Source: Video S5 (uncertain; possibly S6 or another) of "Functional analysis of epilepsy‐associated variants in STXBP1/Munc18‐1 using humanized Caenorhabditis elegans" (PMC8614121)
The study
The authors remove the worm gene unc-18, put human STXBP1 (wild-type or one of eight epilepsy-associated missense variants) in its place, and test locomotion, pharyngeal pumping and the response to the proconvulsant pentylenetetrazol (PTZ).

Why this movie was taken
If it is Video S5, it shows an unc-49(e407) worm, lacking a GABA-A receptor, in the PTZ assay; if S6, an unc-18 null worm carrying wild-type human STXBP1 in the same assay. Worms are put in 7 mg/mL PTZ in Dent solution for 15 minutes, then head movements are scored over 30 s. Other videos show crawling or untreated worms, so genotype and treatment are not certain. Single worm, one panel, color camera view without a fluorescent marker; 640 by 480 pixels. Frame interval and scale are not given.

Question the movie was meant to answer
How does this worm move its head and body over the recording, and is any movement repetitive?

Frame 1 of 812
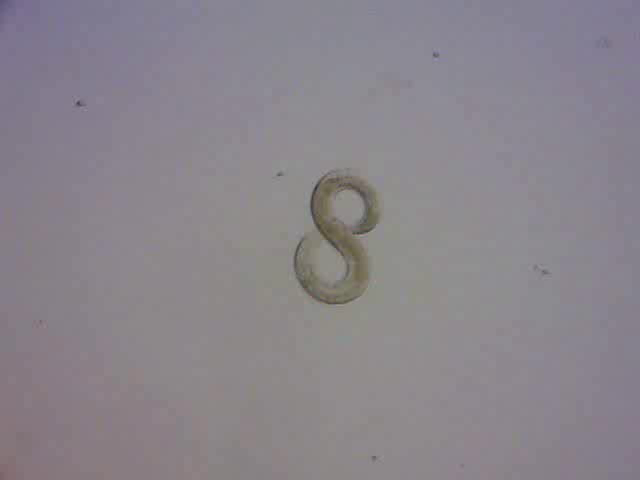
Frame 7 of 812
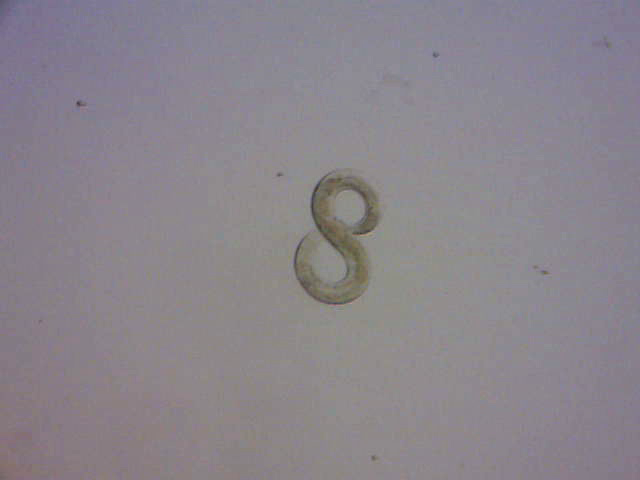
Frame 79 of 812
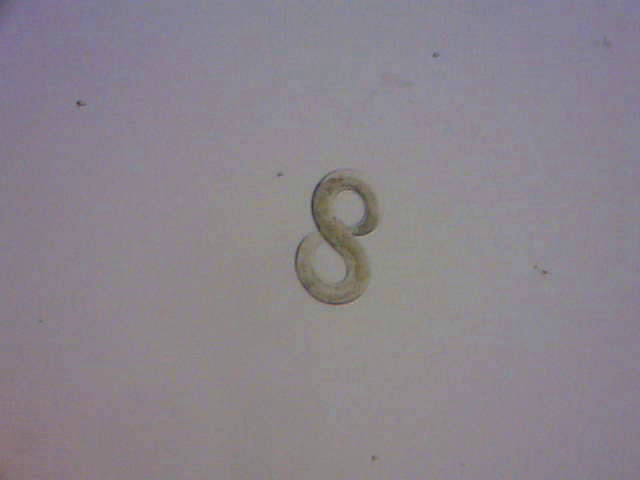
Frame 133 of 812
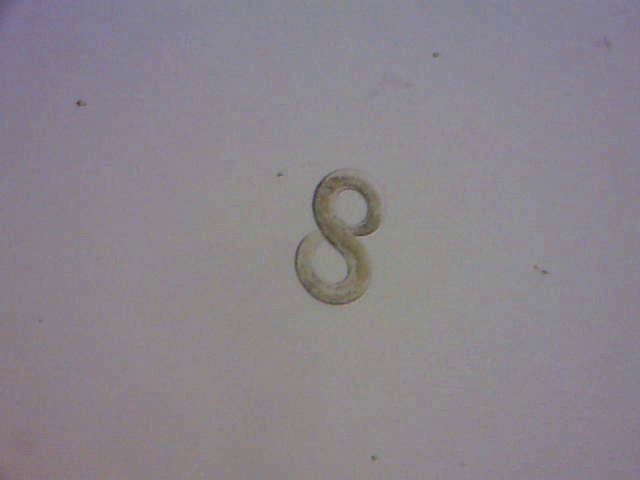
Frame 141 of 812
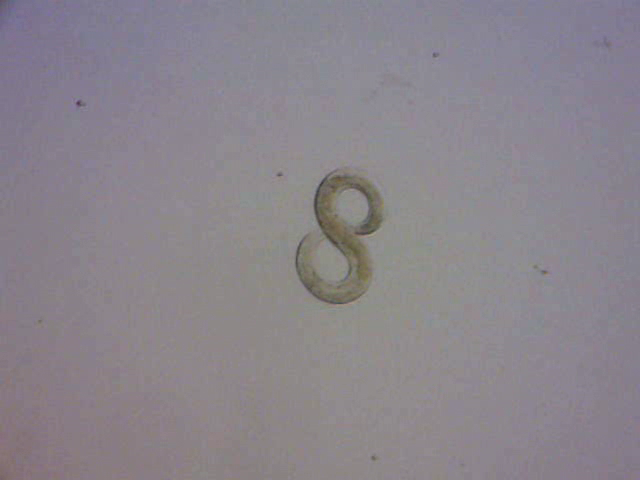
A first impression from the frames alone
A tight double bend persists through the movie without a travelling wave. Seen: both deep bends stay on the same body regions and same sides in every sampled frame, and even after the late opening the worm is far from straight. Established: a relaxed worm tends to straighten elastically, and swimmers usually pass shallower C-shaped bends along the body. Inference: opposite sides probably hold tone in two regions, like one phase of a wave stopped in place. This is neither general shortening nor flaccid paralysis. The motor circuit could be locked in one phase, muscle could be stuck contracted, or contact with the dish could hold a slack body. Genotype and drug are uncertain, so no cause follows.

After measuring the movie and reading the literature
Near-motionless worm keeps a fixed figure-eight shape
In this one movie a worm keeps two opposite bends on the same parts of its body throughout; it is probably the nearly paralysed unc-18 mutant that the paper already describes, and whether its muscles actively hold the shape cannot be told.

What cannot be tested comes first. The movie has no muscle or neuron signal, no touch, no caption, no scale and no time base. Whether the worm actively holds its shape, and why, is therefore untested. Everything below concerns one worm in one movie.

A crawling or swimming worm passes bends along its body. This worm does not. I carried a hand-drawn midline through 134 blocks of frames by optical flow and measured curvature. The two deep opposite bends stay on the same body halves, and the point where curvature changes sign stays at 47-49% of body length. The raw frames agree. In s005, a crawling worm's inflection runs from 19 to 46% in 40 frames, measured with a different tracker. The worm is not fully still: midbody and upper loop shift by 9-12 px around frames 120-195 and the lower end opens late. Tracked length drifts by about 5%, so the smaller angle changes are uncertain. I found no repeated frames or camera drift.

Which worm is it? The prompt suggests a PTZ assay movie. The camera format suggests otherwise. Main shares size and tint with s004, s005 and s008, which show worms on plates, while s001-s003 are larger and grey. s001 shows repeated head-region jumps resembling PTZ bobbing. The paper cites four movement and three PTZ videos. I infer, at about 65%, that this is Video S1, the unc-18 null worm called virtually paralysed. Evidence against: the background lacks plate features, s003 contains other worms and eggs, I showed bobbing in only one of the two PTZ movies where it is expected, and s008 also has poorly moving worms. Nor is a held curled outline unique: one object in s005 barely changes.

The first reader proposed that opposite sides hold tone, like one phase of a wave stopped in place. This remains possible but has no positive evidence. On agar, surface water can keep a slack worm bent (established knowledge). In liquid, a sharply bent resting posture is already reported for quiescent worms (PMC7478975).

The nearest known result is the source paper's own near-paralysis of unc-18 nulls; only the description of this figure-eight is left as new. I viewed Figure 4 and read the supplement. Figure 2, the locomotion plot, was not opened because the call allowance ran out; I read only its legend.

Verdict: the fixed double bend is confirmed in 1 of 1 worm; the locked-phase reading cannot be told; interest is low.

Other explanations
Identity rivals: V84D worm, Video S4 (about 12%): same camera style, but V84D keeps 37% of control body bends, more than seen here. Rescued worm in PTZ, Video S6 (about 10%): no bobbing fits, and the background is clean; camera format argues against, and s002 fits S6 better. unc-49 or P335L worm in PTZ, S5 or S7 (about 8%): not every such worm bobs and posterior paralysis is known for unc-49, but no repetitive motion is seen. Other (about 5%).
State rivals (not exclusive of the above): active tone in two opposite regions, a locked motor phase (about 20%): stable deep shape for it; nothing measures tone. Slack body held by the surface: equally untested. Quiescent worm in liquid with a sharply bent posture (about 8%; PMC7478975). Dead worm (about 3%): the late opening at one end and the abrupt shifts argue against, but outside nudging of the dish was not excluded beyond the fixed speck.
Slow travelling wave: not seen over this recording (inflection 47-49%); a wave slower than this recording is not excluded.

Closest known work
Nearest: PMC8614121 (source, opened in passages): near-paralysis of unc-18 nulls, the same if this is S1. Left as new: only the description that one worm held two opposite bends with a fixed inflection.
PMC7478975 (opened in passages): resting wild-type worms in liquid keep 'a characteristic sharply-bent posture'; a held bend, different setting.
PMC2834598 (opened in passages): swimming alternates with quiescence lasting minutes; no posture detail in passages read.
PMC6200019 (opened in passages): unc-49 worms in PTZ head-bob with a paralysed posterior; progressive paralysis with time; no coil in passages read.
PMC3061876 (opened in passages): unc-18(e81) has a paralytic null phenotype.
PMC10697816 (opened in passages): unc-18 nulls severely impaired in locomotion but viable.
PMC11074783 (opened in passages): UNC-18 found by its paralysed phenotype; needed for acetylcholine and GABA release.
PMC7606450 (opened in passages): motility of unc-18 e81 and sks1 too low to show further loss.

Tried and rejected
Repetitive head motion in main: none found by patch phase correlation; the visible case, s001, was measured by another method (intestine front), so sensitivity of the patch method to bobbing was not shown. Travelling wave: not seen. Camera drift and repeated frames: not seen. view_frames failed on s002, so it was viewed with Python. Corrected from my first version: s003 is not a single-worm view; main is not the only near-motionless object in the plate-style movies (s005 top left); the upper bend's tightening is within possible tracker drift; the identity estimate is lowered from 80 to 65%.

